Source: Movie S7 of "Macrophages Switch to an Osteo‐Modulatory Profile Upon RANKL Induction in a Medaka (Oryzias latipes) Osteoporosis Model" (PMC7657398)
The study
The authors use transgenic medaka (Oryzias latipes) in which a heat shock switches on RANKL, a signal that induces ectopic osteoclasts. They film macrophages and bone cells in living, anaesthetised embryos embedded in agarose.

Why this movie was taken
It shows macrophages together with bone-forming cells after RANKL induction. The embryo is rankl:HSE:cfp/col10a1:GFP/mpeg1:mCherry-F, heat-shocked at 9 days post fertilization at 39°C for 2 hours. Red is membrane-targeted (farnesylated) mCherry in macrophages (mpeg1 promoter); green is GFP in osteoblast precursors (col10a1), not osteoclasts. The heat-shock promoter also drives CFP, but no separate CFP channel is indicated. Single panel, confocal time-lapse, in the region of the vertebral column. White arrows and the white box are the authors' annotations. The clock (hh:mm:ss) runs from 00:00:00 to 09:34:10, about 5.4 min per frame; filming began 6 hours post heat-shock. Scale bar 50 µm.

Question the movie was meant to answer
After RANKL induction, what do macrophages near the vertebral column do over time, and how are they positioned relative to osteoblast precursors?

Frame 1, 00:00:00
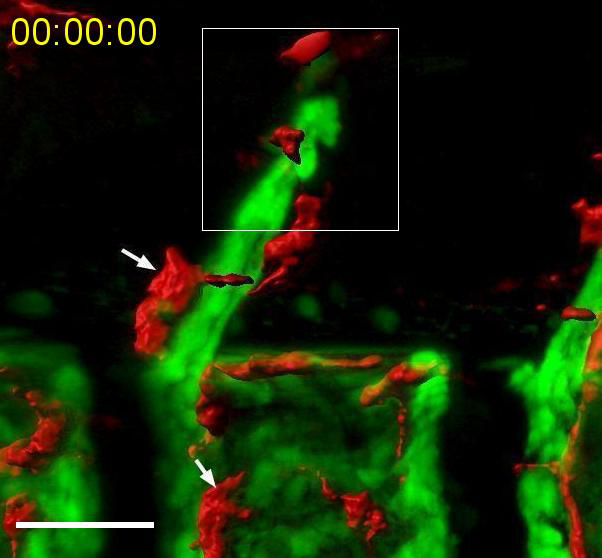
Bone-forming and bone-resorbing lineages share the surfaces of the medaka vertebral column. GFP marks col10a1-expressing osteoblast precursors, which sheathe a slender arch (probably a neural arch) and form bands along the vertebral body below. The dark gaps between neighbouring bands are probably intervertebral regions.

Membrane mCherry outlines mpeg1-expressing macrophages. These cells patrol tissue and clear debris, and in other work they can also supply osteoclast precursors. RANKL, normally a local signal, binds RANK on myeloid cells and drives them toward osteoclast fate. Here the heat shock supplies it broadly, so the film can test whether macrophages gather at bone, linger beside osteoblast precursors or move on.

Six hours after heat shock, macrophages already lie along the bone-forming cells. One arrowed cell, large and ruffled, sits at the arch base; a thin mCherry-positive streak crosses the arch beside it, but whether it is that cell's process is unclear. Others stretch along the opposite side of the arch and the vertebral body's upper edge, while the boxed arch tip has a smooth, compact cell and a small angular one.

This varied morphology suggests some cells are spread on surfaces and others are probing or moving. Without an earlier or uninduced view, their positions cannot be credited to RANKL, and no osteoclast marker shows whether any have differentiated. Apparent overlap in this rendered volume does not prove contact.

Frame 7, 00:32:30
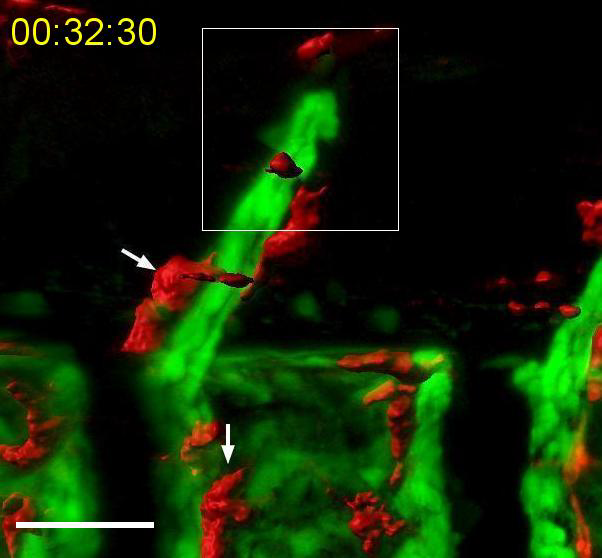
Macrophages are patrolling the bone surface, but each behaves differently. The cell along the vertebral body's upper edge first stretches until it spans nearly the whole edge at about 22 minutes. It then pulls its rear away from the arch base by about 45 µm in 11 minutes, gathering at the opposite corner. This extend-then-retract sequence suggests actin-driven protrusion followed by actomyosin contraction, with the osteoblast-lined edge probably acting as a track.

The small cell in the box trades its branches for a compact body while shifting only slightly along the arch. Both arrowed macrophages stay put, the one at the arch base still remodelling its outline. Another cell thickens along the vertebral body's inner margin.

The thin mCherry strand crossing the arch fades to dots and returns, so it may be a fine process near the detection limit rather than one repeatedly rebuilt. GFP-positive osteoblast precursors barely change, consistent with macrophages moving over a stable scaffold. Whether RANKL drives this motility remains open.

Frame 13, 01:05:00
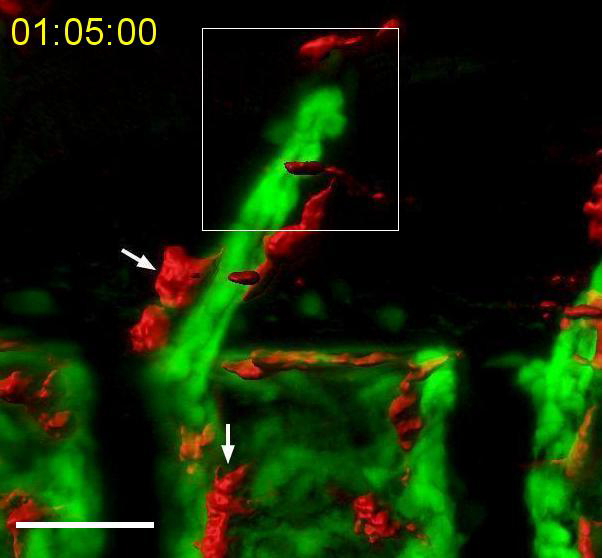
The macrophage on the vertebral body's upper edge is shuttling along the bone surface rather than migrating away. From the far corner it sends a thin process back toward the arch, then the bulk of the cell follows: its leading end advances about 40 µm in 11 minutes, leaving a gap at the corner. By 01:05 mCherry again spans most of the edge, though the corner part may belong to the neighbour on the inner margin. Such reversals suggest local patrolling, probably by alternating actin protrusion at either end.

A macrophage in the adjacent vertebra briefly probes the intervertebral gap, withdrawing its process by 01:05. The small boxed cell is last recognisable at 00:37; from 00:43 only a thin mCherry streak crosses the arch at that level, so the cell has either flattened or slipped out of the imaged volume. The elongated macrophage below it narrows to a point without leaving. Both arrowed cells hold position, and the cell beneath the arch-base one rounds up.

The osteoblast precursors keep their arrangement, so this motility does not visibly disturb them. None of these behaviours shows osteoclast differentiation.

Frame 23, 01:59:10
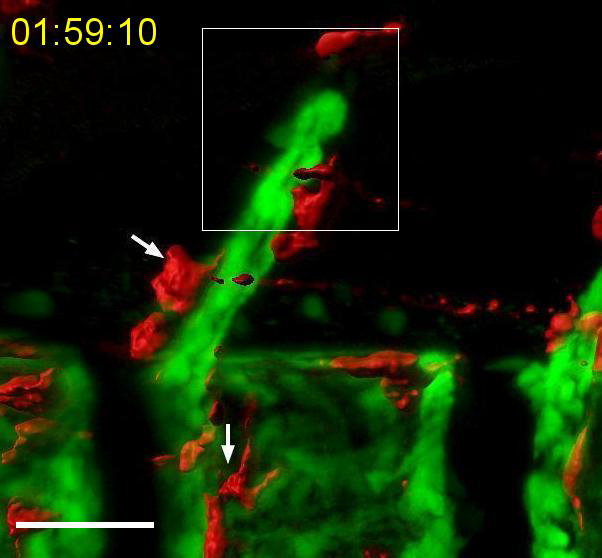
A macrophage makes a round trip along the arch, patrolling the osteoblast precursors. It shortens from its elongated form by 01:15, climbs about 40 µm to near the arch tip by 01:32, then stretches along that end. After 01:48 it comes back down about 25 µm in 11 minutes. The smooth shape changes suggest actin protrusion with actomyosin retraction, probably while adhering to the arch surface.

The macrophage on the vertebral body's upper edge spans it until 01:48, then withdraws toward the far corner within 11 minutes, repeating its first retraction. The arrowed arch-base cell stays put. The arrowed vertebral cell proves distinct from the mass below it: a gap opens between them at 01:37, and it then sends thin branches up and into the vertebral body. Separation of a formerly continuous profile could be two neighbours parting as easily as a cell pinching off, and no rounding precedes it.

A beaded mCherry line lengthens between neighbouring arches, possibly fine macrophage processes. The thin streak across the arch stays in place as the patrolling cell passes, so it is separate from that cell. Osteoblast precursors remain stable.

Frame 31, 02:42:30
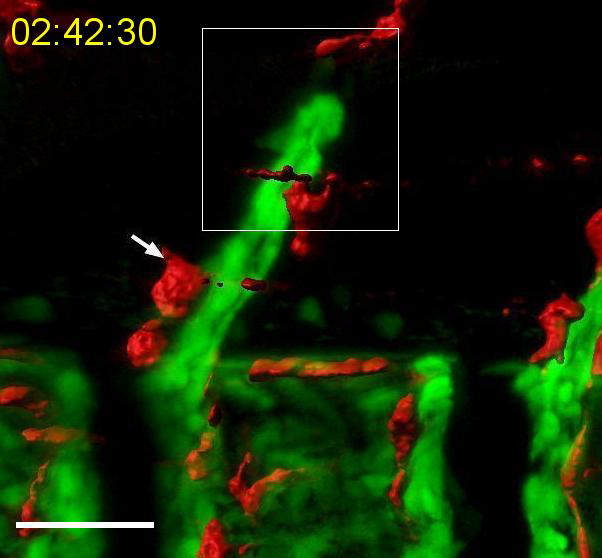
The macrophage on the vertebral body's upper edge makes another patrol run. It sits near the far corner until 02:04, then its front reaches about 30 µm toward the arch base by 02:15 and its rear follows. It touches or nearly touches the base at 02:20–02:26, then extends back the other way. A second macrophage stays behind and stretches down the inner side of the far osteoblast-precursor band, so the corner mCherry belongs to a neighbour with its own, smaller territory.

The arch macrophage now lingers beside the precursors, alternately elongating toward the base and rounding up. Such cycles fit actin-driven probing from a retained attachment. The arrowed vertebral cell loses its long upright branch while its branch across the vertebral body lengthens, and the arch-base cell holds.

The beaded line fades as the neighbouring arch's macrophage becomes compact and upright, but it keeps to one level and cannot be assigned to that cell. The precursors remain stable.

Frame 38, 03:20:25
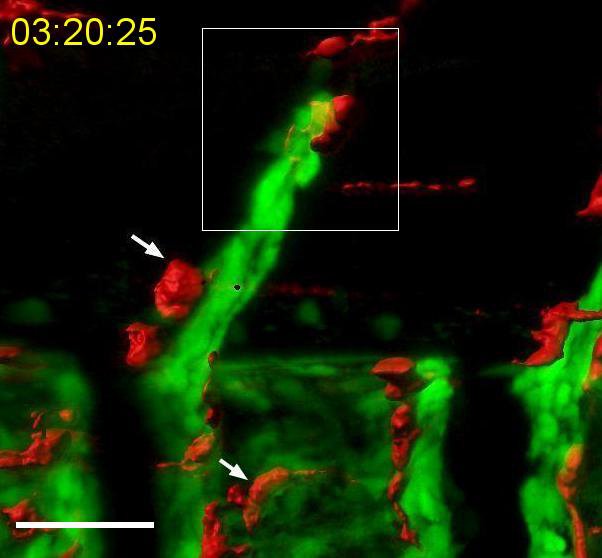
The arch macrophage patrols again, reversing its downward probing. It sends a process toward the tip by 02:53 and its body follows, so by 03:20 it has climbed about 30 µm and spread across the tip. Its mCherry overlaps the precursors' GFP there, suggesting close apposition or wrapping, although depth overlap could look the same. This front-first, body-following motion fits actin-driven crawling.

The upper-edge macrophage reaches the far corner by 02:53, extends back toward the arch base by 03:04–03:09, then draws its rear in by roughly 30 µm in one 5-minute step. It rounds up close to the neighbour on the inner margin, perhaps a brief meeting. On the adjacent arch, a macrophage stretches upward, then shortens and spreads.

The arrowed vertebral signal comes apart: its small branched portion separates from the long, smooth cell body by 03:15–03:20. It was probably either a shed or thinned process, or a second cell lying behind. The arch-base cell holds its place and loses its pointed top, so sedentary and patrolling behaviours coexist on a stable precursor scaffold. A beaded mCherry line remains after the arch macrophage climbs away, so it is probably not that cell's process.

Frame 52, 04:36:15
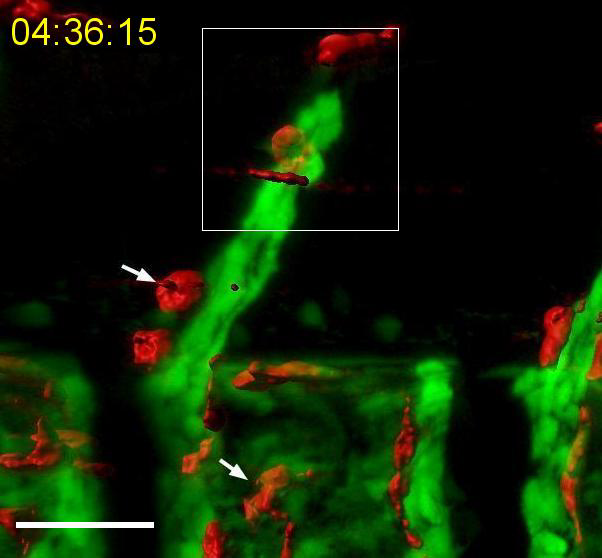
Two macrophages beside the arch draw in and round up almost together, the shape change that precedes mitosis in most adherent cells (PMC10104879), although it can also be a pause. The boxed cell first explores: from the tip it sends thin, branched processes over the osteoblast precursors by 03:47, and its bulk shifts after 04:09. By 04:36 it is a ring-like body about 12 µm across with a short tail, roughly 17 µm below its starting place. The paler centre could be a vacuole or just thin membrane, so it does not demonstrate phagocytosis. The arrowed arch-base cell rounds between 04:20 and 04:30 without leaving, its projected area falling from about 285 to 200 µm², as expected if cortical actomyosin tension pulls in a spread cell.

The upper-edge macrophage stretches along the bone from 03:31 to about 04:14 and draws into the far corner by 04:20. It then extends back and pulls its rear about 25 µm from that corner in 11 minutes, gathering near the arch base. The arrowed vertebral cell extends a thin downward branch.

The beaded lines keep to fixed levels, crossing the arch and even the arch-base cell. They are probably near the face of the imaged volume, perhaps thin macrophages or another mCherry-positive structure, rather than processes of these cells. The precursor scaffold remains stable.

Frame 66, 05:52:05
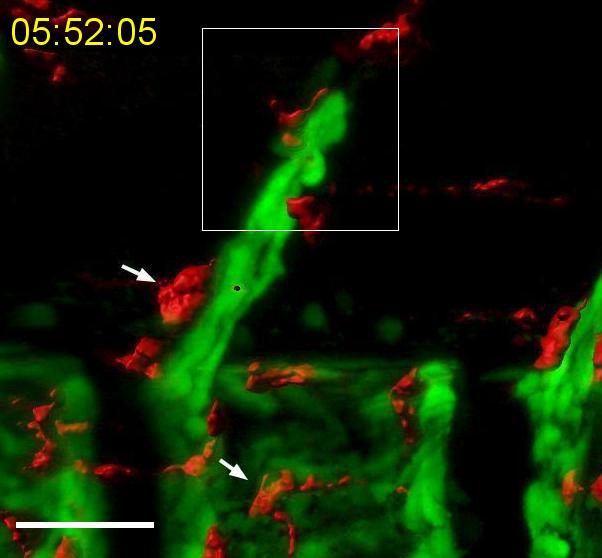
Two macrophages probably divide within minutes of each other beside the arch. The rounded arch-base cell elongates at 04:47, and at 04:52 it is two similar lobes joined across a waist about 8 µm wide, as when a contractile actomyosin ring pinches a cell. The lobes flatten and re-spread side by side from 04:57, one toward the arch, and a crease often marks their border. Rounding, furrowing and re-spreading in that order fit cytokinesis, though without a nuclear marker completion is not certain.

The ring-like cell near the arch tip resolves into two bodies about 12 µm apart at 04:52. The upper one stays and sends out branches. The other leaves by 05:03 as a strand overlapping the precursors, reaches the arch's opposite face and gathers about 30 µm below by 05:14, then lengthens, rounds and climbs back by 05:52. This also fits division, with one daughter staying and one patrolling. It is less certain because a tail of mCherry already lay below the ring, so two overlapping cells could have parted.

The upper-edge macrophage spans the edge at 04:47 and withdraws to the arch base by 05:03, while its neighbour pulls up into the corner. Contact might trigger both retractions, but chance timing is possible. The precursor sheath keeps its notch and rounded lobe, uncovered again as the cells part.

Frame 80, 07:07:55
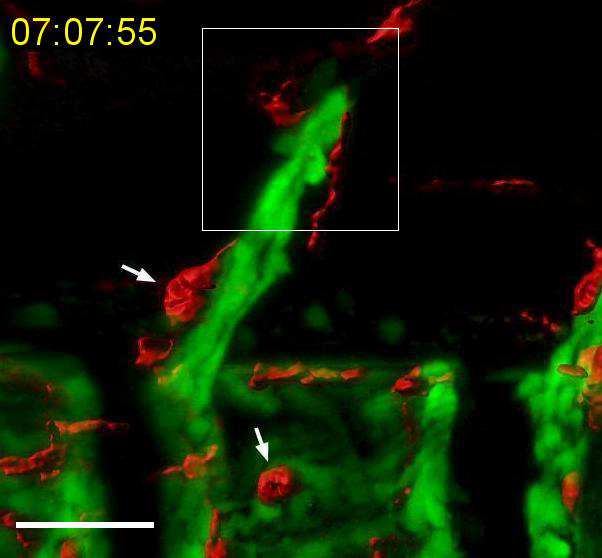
The arrowed vertebral macrophage switches from probing to a compact, rounded state without leaving its place. It loses its long side branch between 06:19 and 06:30, throws it out again to about 30 µm at 06:51, then pulls everything in within one 5-minute step. From 06:57 it is a rounded cell about 13 µm across with a dark centre. Retraction this quick suggests actomyosin contraction. Rounding could precede migration, division or engulfment, or be a pause; the two cells by the arch rounded like this before they split. The dark centre alone does not show phagocytosis or osteoclast fate.

On the arch's opposite face, the roaming macrophage descends, curls and elongates until 06:40. mCherry then stretches along the precursors as a strand reaching the tip, about 50 µm long by 07:07. The branched cell across the tip persists throughout, so these are two separate cells, as expected of separated daughters.

The upper-edge macrophage re-extends toward its corner neighbour, and one on the adjacent arch climbs about 20 µm after 06:40. The arch-base pair stay pressed together, ruffling, before the upper one sends a thin process up the arch. The precursor scaffold is unchanged.

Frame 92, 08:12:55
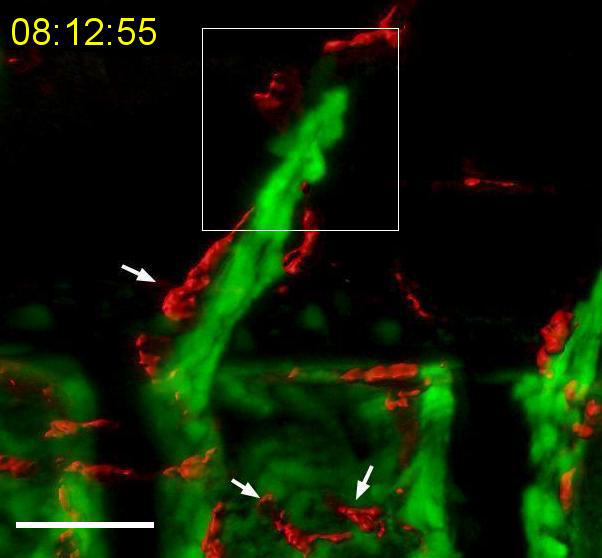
The arrowed vertebral macrophage appears to divide, so its earlier rounding was most likely mitotic. The round cell becomes lobed at 07:13–07:18, and by 07:29 two bodies lie about 18 µm apart, joined by a thin mCherry-positive bridge. This sequence fits cytokinesis, when an actomyosin ring pinches the membrane. Both presumed daughters then spread and branch, send long processes deeper into the vertebra and lose their bridge by about 08:02; by 08:12 they are separate cells lower down. Two overlapping cells parting remains possible without a nuclear marker. Division would expand the macrophage pool beside bone-forming cells, but this film alone cannot attribute it to RANKL.

Elsewhere patrolling continues. The opposite-face arch macrophage withdraws from the tip, compacts by 07:29, then stretches partway back up. The upper-edge macrophage gathers at the far corner by 07:51, while the adjacent-arch cell climbs, then descends about 35 µm between 07:40 and 08:02. The arch-base pair keep their foothold: the lower body stays rounded while the upper draws out along the precursors, taking their joint length to nearly 50 µm. The precursor scaffold stays stable.

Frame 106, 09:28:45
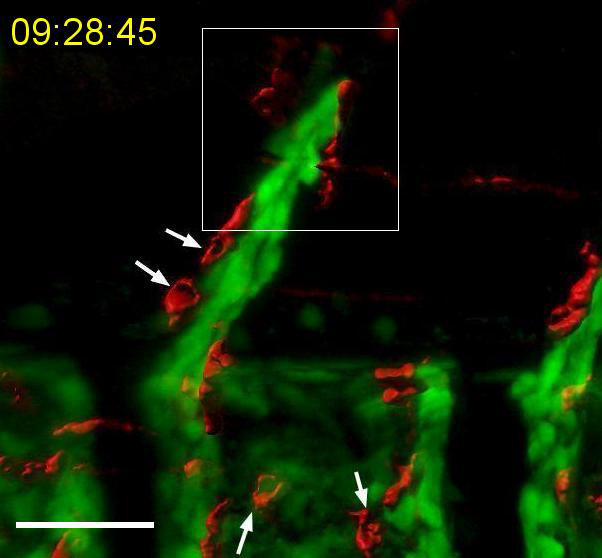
The two arch-base macrophages part, completing a separation that began when the rounded cell furrowed at 04:52. The link between the rounded lower body and the slender upper one thins to about 3–4 µm by 08:34, and a gap is open by 08:45. They stay apart to 09:28, about 30 µm between centres, with the upper one lying along the osteoblast precursors. Presumed sisters thus stayed together for nearly four hours before one began to move off along the bone; the dark centres identify neither nuclei nor phagosomes. The smaller macrophage beneath them thins into fragments over the arch foot by 08:29.

The presumed vertebral daughters also remain separate, roughly 40 µm apart. One sends a process back up by 08:56 and its body follows about 20 µm, returning toward the site of division.

The opposite-face arch macrophage sends a thin process upward, then its bulk follows, covering the tip's margin by 09:17. A macrophage reappears on the vertebral body's inner margin below the arch base at 08:45 and reaches around the corner by 09:01. Meanwhile the upper-edge cell gathers at the far corner by 08:50, extends again and withdraws by 09:23. The precursor scaffold stays largely stable.

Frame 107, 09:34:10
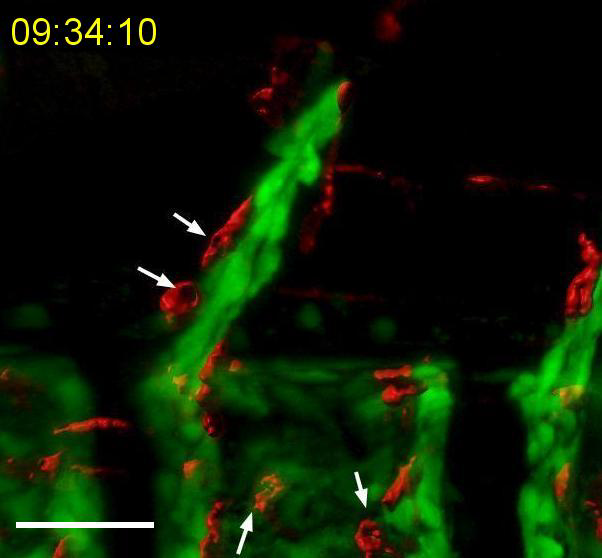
The macrophages are still patrolling as the film ends, with no common move toward or away from bone. The one on the arch's opposite face reverses again: its upper end stays at the tip as a small rounded body while its lower end reaches about 18 µm toward the base in one 5-minute step and its middle thins to a beaded strand. This fits actin-driven protrusion from a retained attachment. The adjacent-arch cell draws up its lower edge by several µm.

Both arrowed pairs remain separate, about 30 and 40 µm apart. Separation alone would not show division, but each pair came from a cell that first rounded and furrowed, so both are probably sisters. One presumed vertebral daughter pulls in its upper process and compacts.

Over nine and a half hours, macrophages shuttled along, lingered beside and probably divided near osteoblast precursors, whose scaffold barely changed. Their closeness suggests opportunity for signalling between them, but from this film alone, without an uninduced control or an osteoclast marker, neither RANKL dependence nor osteoclast differentiation can be judged.

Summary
Macrophages, marked by membrane mCherry, patrol vertebral surfaces lined by GFP-positive osteoblast precursors. Probably using actin protrusion and actomyosin retraction, they extend a process, bring the body after it, pause and often reverse.

From 00:00 to 03:20, macrophages shuttled along the vertebral body's upper edge, and one climbed and descended the arch. Between 04:20 and 04:36 the arrowed arch-base cell and a cell near the arch tip rounded up. At 04:52 the arch-base cell was two lobes joined by a waist about 8 µm wide, and the tip cell was two bodies; both probably divided. One tip body stayed while the other crossed to the arch's opposite face. The arch-base pair stayed pressed together until a gap opened at 08:45.

The arrowed vertebral cell rounded at 06:57, was two bridged bodies by 07:29 and two separate cells by 08:12, probably a further division.

Patrolling continued to 09:34, while the precursor scaffold stayed largely stable. RANKL pushes myeloid cells toward osteoclast fate in other work, but no osteoclast marker reports that here.

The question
After RANKL induction, macrophages stay near the vertebral column, patrolling or holding position, and two, perhaps three, probably divide there. Many lie beside or overlap osteoblast precursors along the arch and vertebral edges (00:00, 01:59, 04:36, 07:07, 09:34), without a common move toward or away from them.

Division is best supported by rounding followed by furrowing: arch base at 04:30–04:52 and vertebra at 06:57–07:29. The tip cell at 04:36–05:03 is less certain because overlapping cells could have parted.

Overlap in the rendered volume does not prove contact. This film has no uninduced control. In the study's companion films, macrophages also patrol after heat shock without RANKL, but few lie near the vertebral column. With RANKL, mCherry-covered area over the vertebral bodies rises about 2.7-fold in 18 hours, with no rise in the control. With one embryo each, differently rendered, this suggests RANKL favours gathering at bone rather than switching on patrolling; its effect on division is untested.

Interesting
1. The arch-base and tip macrophages round and split almost in step (04:30–04:52), and a third cell follows about two and a half hours later. RANKL, another shared signal or chance could align them. Confidence is high for the shape sequence at the arch base and moderate for a shared cause. A nuclear histone reporter, counting divisions in heat-shocked siblings with and without the transgene, would test it.

2. Presumed sisters behave differently. The arch-base pair stay together for nearly four hours, the tip pair part within about 15 minutes, and one vertebral daughter returns toward its division site. Local adhesion or precursor cues may decide. Confidence in the cause is low. Single-cell photoconversion with integrin inhibition would test it.

3. Macrophages repeatedly reverse along the same bone surfaces (upper edge, 00:32–03:20; arch, 01:15–03:20), and two upper-edge neighbours retract almost together around 05:03. Adhesive tracks and contact repulsion could together space the cells. I am confident of the reversals, not the cues. Two-colour mosaic labelling, scoring retraction after contact against chance, and precursor ablation would test them.

